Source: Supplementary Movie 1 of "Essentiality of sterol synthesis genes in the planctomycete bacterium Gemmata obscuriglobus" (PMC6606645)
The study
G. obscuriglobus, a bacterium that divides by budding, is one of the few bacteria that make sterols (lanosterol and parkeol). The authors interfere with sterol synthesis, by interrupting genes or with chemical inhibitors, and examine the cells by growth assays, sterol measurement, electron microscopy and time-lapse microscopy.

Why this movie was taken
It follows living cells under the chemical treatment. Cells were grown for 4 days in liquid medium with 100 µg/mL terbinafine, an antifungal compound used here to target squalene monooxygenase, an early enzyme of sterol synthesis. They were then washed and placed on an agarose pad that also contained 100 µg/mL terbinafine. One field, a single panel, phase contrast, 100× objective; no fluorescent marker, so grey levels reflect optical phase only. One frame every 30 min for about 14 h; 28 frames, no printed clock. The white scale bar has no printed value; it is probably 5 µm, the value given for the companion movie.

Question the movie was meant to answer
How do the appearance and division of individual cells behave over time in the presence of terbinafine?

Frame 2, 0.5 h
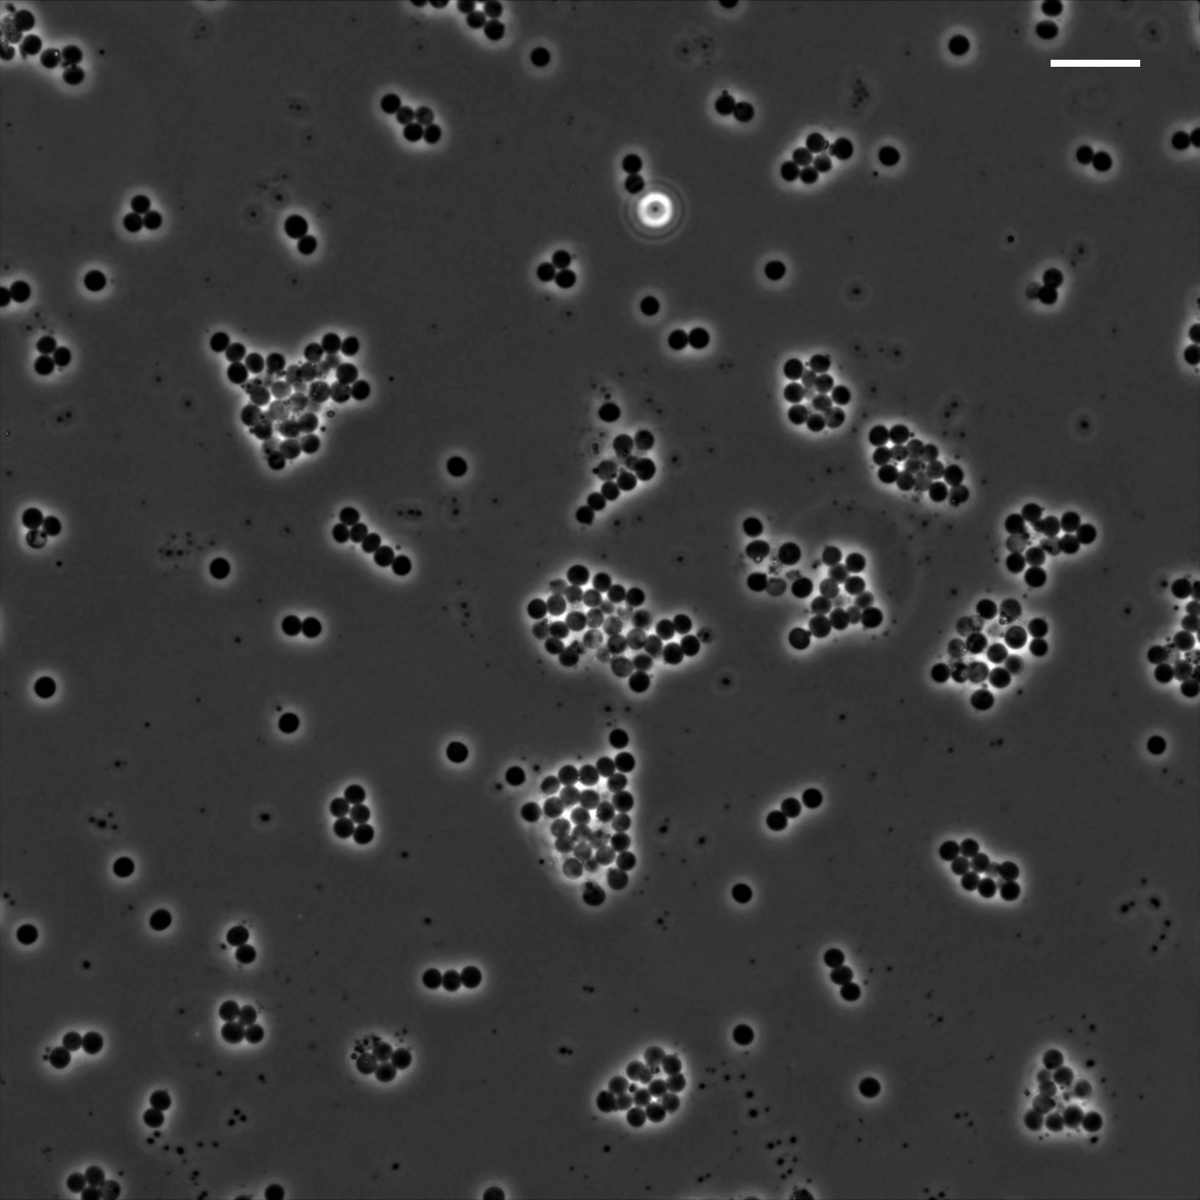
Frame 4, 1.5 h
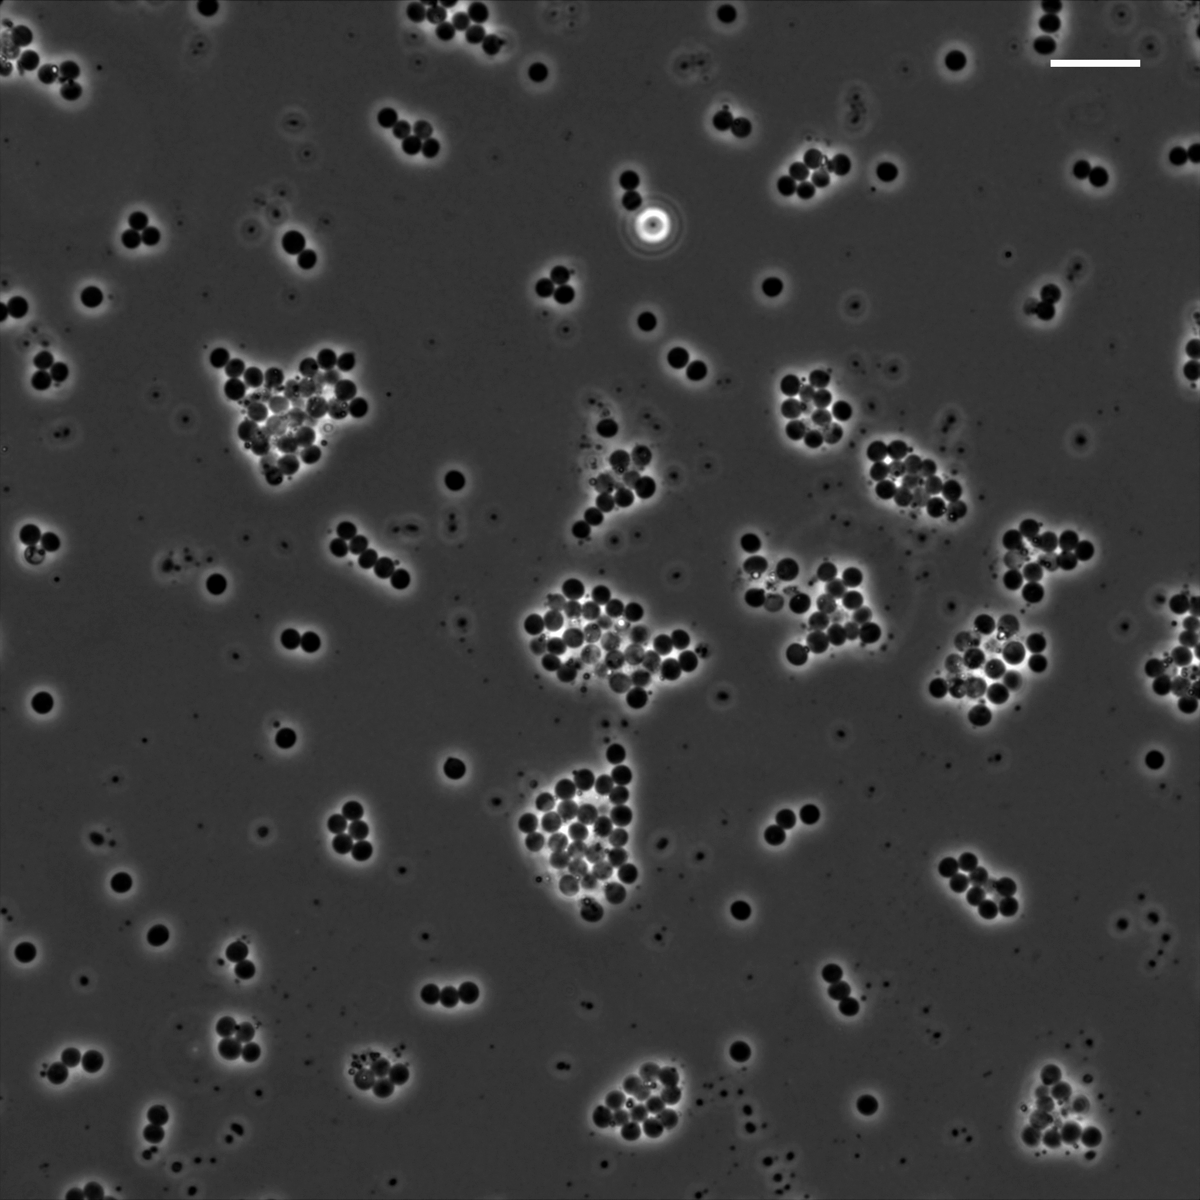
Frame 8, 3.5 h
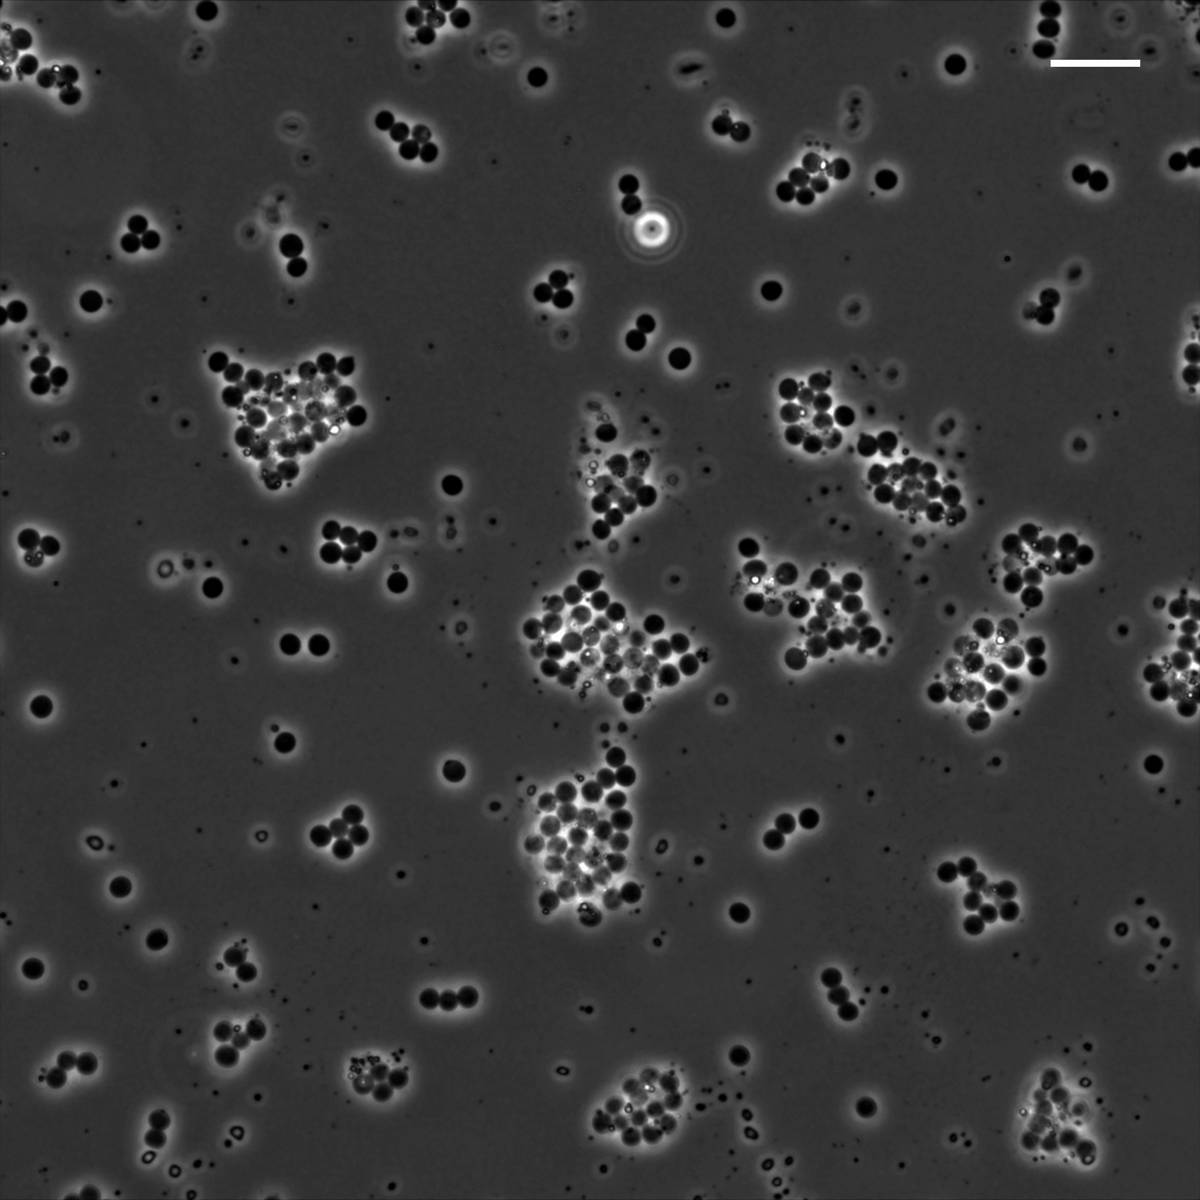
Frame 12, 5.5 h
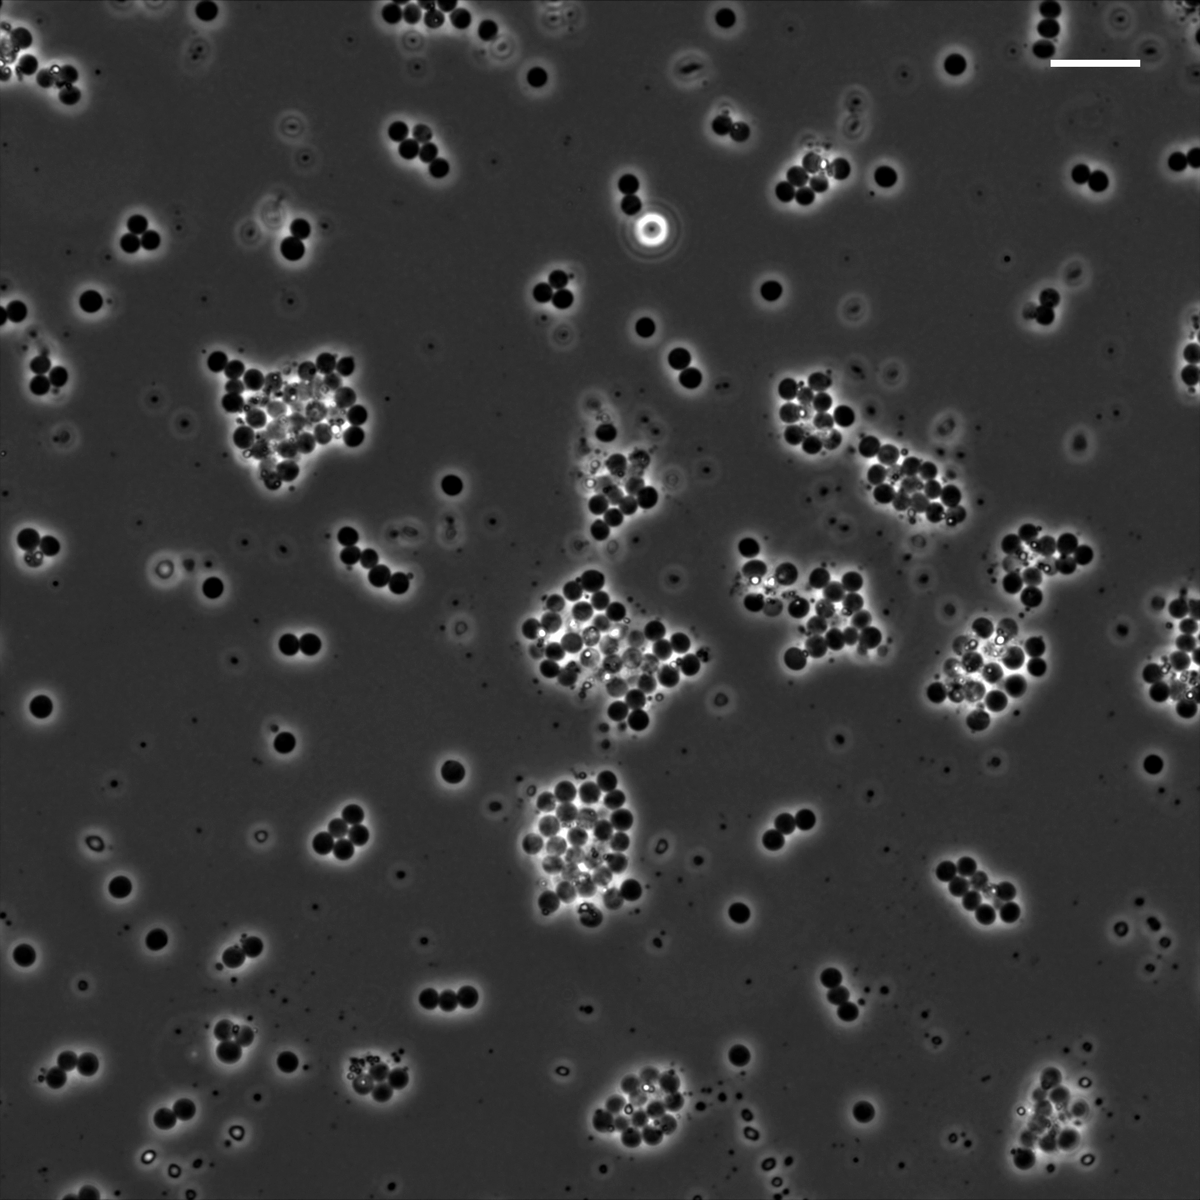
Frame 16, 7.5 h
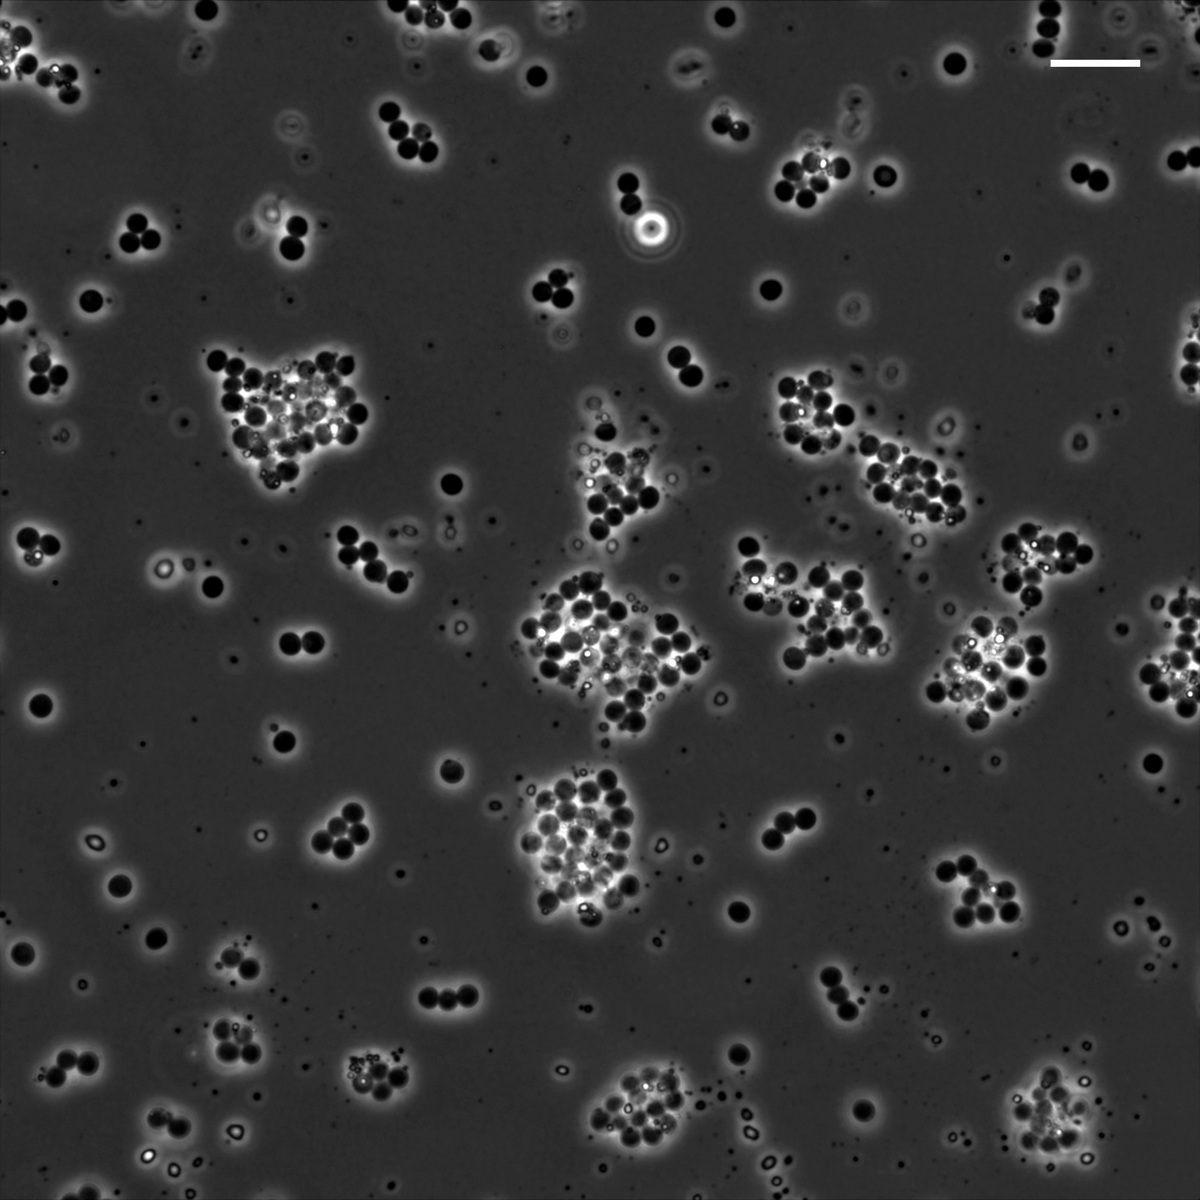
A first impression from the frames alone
Refractile inclusions pass from dark dot to bright body inside cells that stay dense and round. Seen: a dark dot at 0.5 h becomes a ringed body at 1.5 h and a bright body by about 2 h, then persists or brightens to 13.5 h at a fixed place within an unchanged outline. Established: phase contrast can invert when an object's optical path difference becomes large enough. Inference: a compartment grows slowly within a living or at least sealed cell. Stored squalene or another neutral lipid is plausible because terbinafine should block squalene oxidation, but a membrane-bound vesicle or internalised drug would look similar. The inclusion precedes loss of contents in these cells, so it is not simply a sign of lysis.

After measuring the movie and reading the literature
Some bright "inclusions" may be droplets outside cells
In drug-treated bacteria, small bodies turn from dark to bright as reported, but a few spots in empty gel with no cells do the same, and the two named examples sit beside cells, so they cannot be taken as compartments growing inside living cells.

Three tests that would decide this cannot be run on these files: a focus stack, chemical identification, and a drug pad without cells. A fourth, whether interior bodies travel with their cells, was run and is undecided, because three of four cells moved one pixel or less; the fourth weakly favours attachment.

What is seen. Both named bodies brighten from background or darker to over four times background by 2 h, while six of six isolated cells stay dark. Late values reach display saturation, and the first four frames drift. But neither named body is clearly inside a cell: one lies at a junction between cells and shifts late, the other sits below a flattened cell. 

Empty gel is the useful comparison. Of 88 strong dark spots well away from cells at 2 h, six become rings with a bright centre by the end. Reversal depends on size: four of the six largest reverse, two of 25 of the next class, and none of the 57 smaller ones. Three hand-tracked spots outside cells go from almost black to about 3.7 times background. So a living, sealed cell is not required for this optical sequence. Equally, 82 of 88 open spots were not scored as reversing, and bright bodies are commoner around cell clusters, which my reading does not fully explain. Movie 2, with lanosterol, has 1-6 strong background spots per frame against 47-188 here.

What is inferred. Growing droplets, possibly rich in terbinafine, would fit: the pad held 100 ug/mL, the drug is poorly soluble, and similar solvent-delivered compounds form growing droplets. Lipid or vesicles shed by dying cells is a serious rival, given debris in mutant cultures. 

Four followed bodies lie within cell outlines and enlarge, and at least two cells in Movie 2 gain bright interiors without surrounding spots. Real internal structures therefore probably exist; my claim does not cover them.

The paper reports the inclusions and reads them as failed budding. Fig. 3b shows rings at the cell edge and dots in the pad; Figs 1 and 2 do not show this experiment. The squalene idea was already accepted as 'very likely' in peer review. What is left as new is the reversal in cell-free gel and its dependence on size. Whether Fig. 3d counted such droplets is untested; a drug pad without cells would be the cheapest check.

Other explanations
1) Lipid or vesicles released by dying cells (about 30%): crowding near clusters and debris in sqmo-mutant EM fit; spots far from cells at frame 1 and near-synchronous darkening by frame 2 fit less well. 
2) Squalene or other lipid stored in cells (about 15% for the named bodies; undecided for the 4 interior ones): enzyme block fits, interior bodies enlarge, fourth moves about 1-2 px with its cell, round profiles in treated-cell EM. Does not by itself explain cell-free spots. 
3) Failed buds, the authors' reading (about 5%): bodies touch cell edges; does not explain cell-free spots. 
4) Focus drift alone (about 3%): frames 1-4 drift about 23 px with rising sharpness, so the early darkening could be partly focus; but neighbouring small spots stay dark while large ones reverse. 
5) Interior bodies could be droplets above or below cells; one focal plane cannot decide.

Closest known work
Nearest: PMC6606645 (source, opened): same bodies and drug, read as cell inclusions; its peer review already contains the squalene idea. New here: the same reversal in 6 of 88 cell-free spots and its link to spot size. PMC10518816 (opened by passages): hydrophobic compounds in DMSO or ethanol form growing droplets in water that may go unnoticed in biology; other compounds, no bacteria. PMC9025016 (opened by passages): terbinafine HCl poorly soluble, worse at higher pH; no microscopy of bacteria. PMC3362563 (opened by passages): Nile Red-positive droplets in fungus after terbinafine in lipid carriers; intracellular, carrier-derived. PMC2656463 (opened by passages): untreated G. obscuriglobus budding; no such bodies in passages found.

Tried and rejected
In-cell versus gap counting: flags ordinary bright gaps, in Movie 2 too; scored 0 bodies in cells although some are visible. Isolated-body count (29 gave nothing; 32 gave 11 at frame 28 but at least one is on a cell, and Movie 2 gave 0-2): replaced by the traced count of 88 spots (39). Early-frame values of interior dots (11) jump to bright gaps, not used. Two of six extracellular traces in a check (mis-centred or unstable) and one more not needed; three used. Co-movement (40) inconclusive because cells barely move. Merging of spots is by eye at 30-min intervals (7, 39), not counted.

